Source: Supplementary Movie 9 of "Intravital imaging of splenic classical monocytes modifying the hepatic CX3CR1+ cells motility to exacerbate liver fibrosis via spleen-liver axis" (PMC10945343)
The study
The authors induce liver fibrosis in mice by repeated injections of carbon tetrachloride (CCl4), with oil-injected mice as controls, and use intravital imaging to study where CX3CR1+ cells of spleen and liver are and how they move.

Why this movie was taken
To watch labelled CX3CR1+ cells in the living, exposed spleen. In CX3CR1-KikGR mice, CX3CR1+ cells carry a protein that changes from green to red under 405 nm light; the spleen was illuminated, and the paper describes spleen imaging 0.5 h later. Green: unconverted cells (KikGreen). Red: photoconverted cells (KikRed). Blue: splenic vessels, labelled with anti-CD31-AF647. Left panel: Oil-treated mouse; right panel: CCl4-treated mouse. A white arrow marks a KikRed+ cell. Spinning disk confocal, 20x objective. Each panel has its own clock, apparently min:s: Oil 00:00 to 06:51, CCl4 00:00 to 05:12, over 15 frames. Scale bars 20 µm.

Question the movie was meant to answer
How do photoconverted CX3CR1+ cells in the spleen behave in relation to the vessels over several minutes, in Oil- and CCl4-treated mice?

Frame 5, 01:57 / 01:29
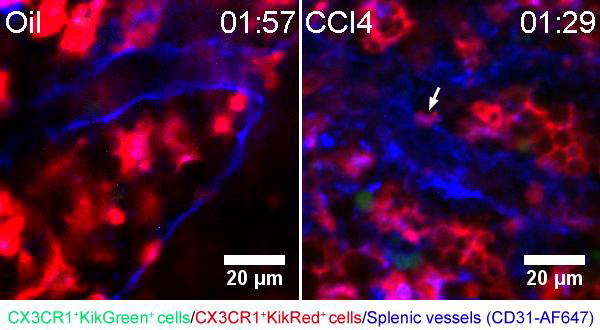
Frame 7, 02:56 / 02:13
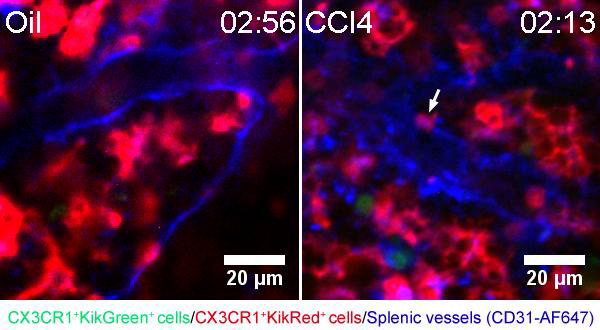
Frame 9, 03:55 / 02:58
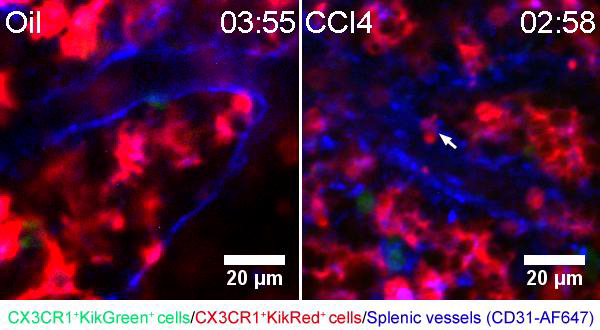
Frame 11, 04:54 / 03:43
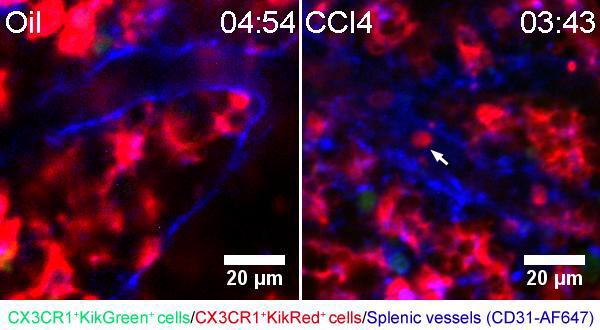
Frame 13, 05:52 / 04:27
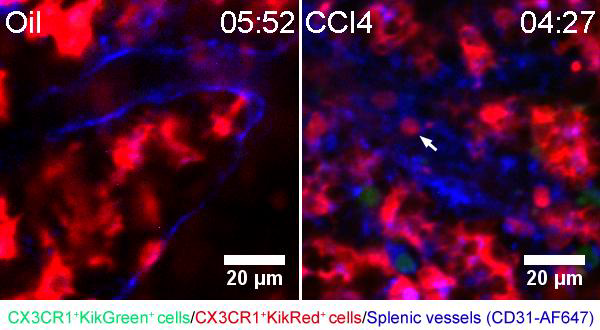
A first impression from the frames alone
Apparent reverse transmigration: the cell body empties into a lumen-facing lobe, pauses, then moves as one rounded cell. Seen: a compact KikRed cell at the margin forms a bud (frame 8), becomes two lobes with a narrow waist (frame 9), is mostly one rounded body (frames 10-11) and shifts about 6 µm along the vessel by frame 12. Established: splenic monocytes can be released to blood, and cells crossing endothelium pass through narrow gaps. Inference: this may be one tissue-to-blood crossing finished in about a minute, followed by arrest on the luminal wall before release. The sequence of hold, fast transfer, second hold and release suggests that detachment is a separate limiting step. A serious alternative is that the field changes depth at the same time: the honeycomb fills, other KikRed bodies appear and CD31 rearranges. The second lobe could then be another cell coming into focus.

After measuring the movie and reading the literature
A spleen cell slips through a vessel wall
In one fibrotic mouse, one labelled spleen cell lying on a vessel wall shifted to the other side of the wall stain within about a minute and later vanished; the authors already report this one cell as leaving the spleen, and the movie cannot show that release is a separate step.

Monocytes held in the spleen can enter the blood, and this movie follows labelled cells near splenic vessels. Four tests that the reading needs cannot be run here: a nuclear label to prove one cell, depth sections, a plasma tracer to prove a flowing lumen, and a perturbation to separate passage from release. The case is one cell of one arrowed, in one fibrotic mouse.

What is seen is clear. The cell sits on the vessel margin, buds in frame 8, has two joined lobes in frame 9, and is one round body from frame 10 until it is gone in frame 15. Red above the CD31 ridge falls from 26,844 to 1,454 between frames 7 and 10, while red below rises from 1,370 to 39,855. In frame 10 an almost red-free ridge separates the body from its old place. It later shifts 6.1 µm along the margin.

Several measurements speak against a simple transfer. Total red grows by 10 to 46%, depending on the measure and the starting frame. The neighbourhood changes too: within a 20 µm ring, red patterns change most over frames 8-11 and CD31 most at frames 7-8, just after the field brightened 1.27-fold. Static structures are near constant over frames 8-10, but only three of the eighteen are close to the cell. Movement in depth, or a second cell, therefore remains possible. The cell overlaps CD31 from the start, so its origin in tissue is assumed. Compact bodies also vanish often with my detector, in both panels, so the disappearance is weak evidence for release.

I put about 65% on one cell moving across the CD31 line and 50% on a completed passage into the lumen. The added claim, that detachment is a separate limiting step, is untested: the pause at frames 10-11 is one interval and the later hold covers three frames.

The paper already reports this event. Its text says the cell 'crossed the vessel wall into the blood flow and then disappeared', and Figure 6I draws the track. Figures S17 and S18 add no second crossing. The other spleen movie was too dense for a fair test; crops around eleven hits showed no resolved crossing, and several were ordinary hopping cells in Oil and CCl4 alike. Elsewhere, neutrophils have been filmed re-entering vessels and crawling before they leave, or detaching rapidly. What remains new is one intermediate frame and the timing of one cell.

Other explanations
1. A second cell enters focus as the first leaves, or one cell moves mainly in depth (about 25%). For: rising total red, local red and CD31 change greatest near frames 7-11, brightening at frames 6-8, brighter lower lobe, no nuclear label. Against: lobes are joined in frames 8-9; static structures are near 1.0 over frames 8-10.

2. Movement along, inside or under the wall, with the crossing produced by projection (about 20%). For: CD31 overlap at the start and again in frame 12. Against: red-free ridge in frame 10.

3. Whole-field jump, drift or splice (under 5%). Against: the whole-field correlation has no drop at frames 8-10 (0.977-0.981).

4. A blood-side or partly emigrated cell retracting and detaching. This overlaps with the main reading; the movie has no frames showing the cell in tissue, so origin is open.

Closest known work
NEAREST: PMC10945343 (source, opened): same cell, same crossing and disappearance. Left as new: only the two-lobed frame and the measured timing of one cell.

PMC4504024 (opened): a neutrophil under venular endothelium re-enters the lumen from 5 min and crawls back to the circulation at 13 min. Same order (crossing, luminal stay, leaving); different cell, organ, and it has cross-sections.

PMC8284598 (opened): neutrophils protrude into the lumen, then move the body through, in inflamed aged venules.

PMC7190919 (opened): reverse-migrating neutrophils re-enter and rapidly detach, so a luminal stay is not constant.

PMC7753044 (opened): brain neutrophils re-enter vessels and are swept away.

PMC13694715 and PMC10431918 (opened): uropod detachment is separately regulated in outward migration; opposite direction.

PMC4956249 (not opened, search result only): blocking JAM-C allows reverse migration of monocyte-derived cells.

PMC2803111 (tried from memory): not in the collection.

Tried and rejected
Whole-field jump at frames 8-10: rejected. Local change in depth: not rejected, since the near-field red and CD31 change most around frames 7-11.

Emptied-plus-nearby-filled detector: main CCl4 8 hits (6 at the arrowed cell, 2 elsewhere), main Oil 4, S8 Oil 4, S8 CCl4 13. Hits repeat the same events and mark ordinary moving cells, so it gives no crossing rate. My first draft gave a denominator of 58 for this test; no such number was computed and it is withdrawn.

Vanishing compact bodies: 23 of 208 in Oil, 18 of 439 in CCl4. Abrupt loss is common for this detector, so disappearance is weak evidence of release.

First draft called the red sum 'broadly conserved'; that was too generous and is withdrawn.

Fixed-disc brightness was contaminated by the arrow at the lower site in frames 13-14; the arrow-masked flux was used.

Left-behind fragment: not kept, because a separate spot is present in frames 1-2.

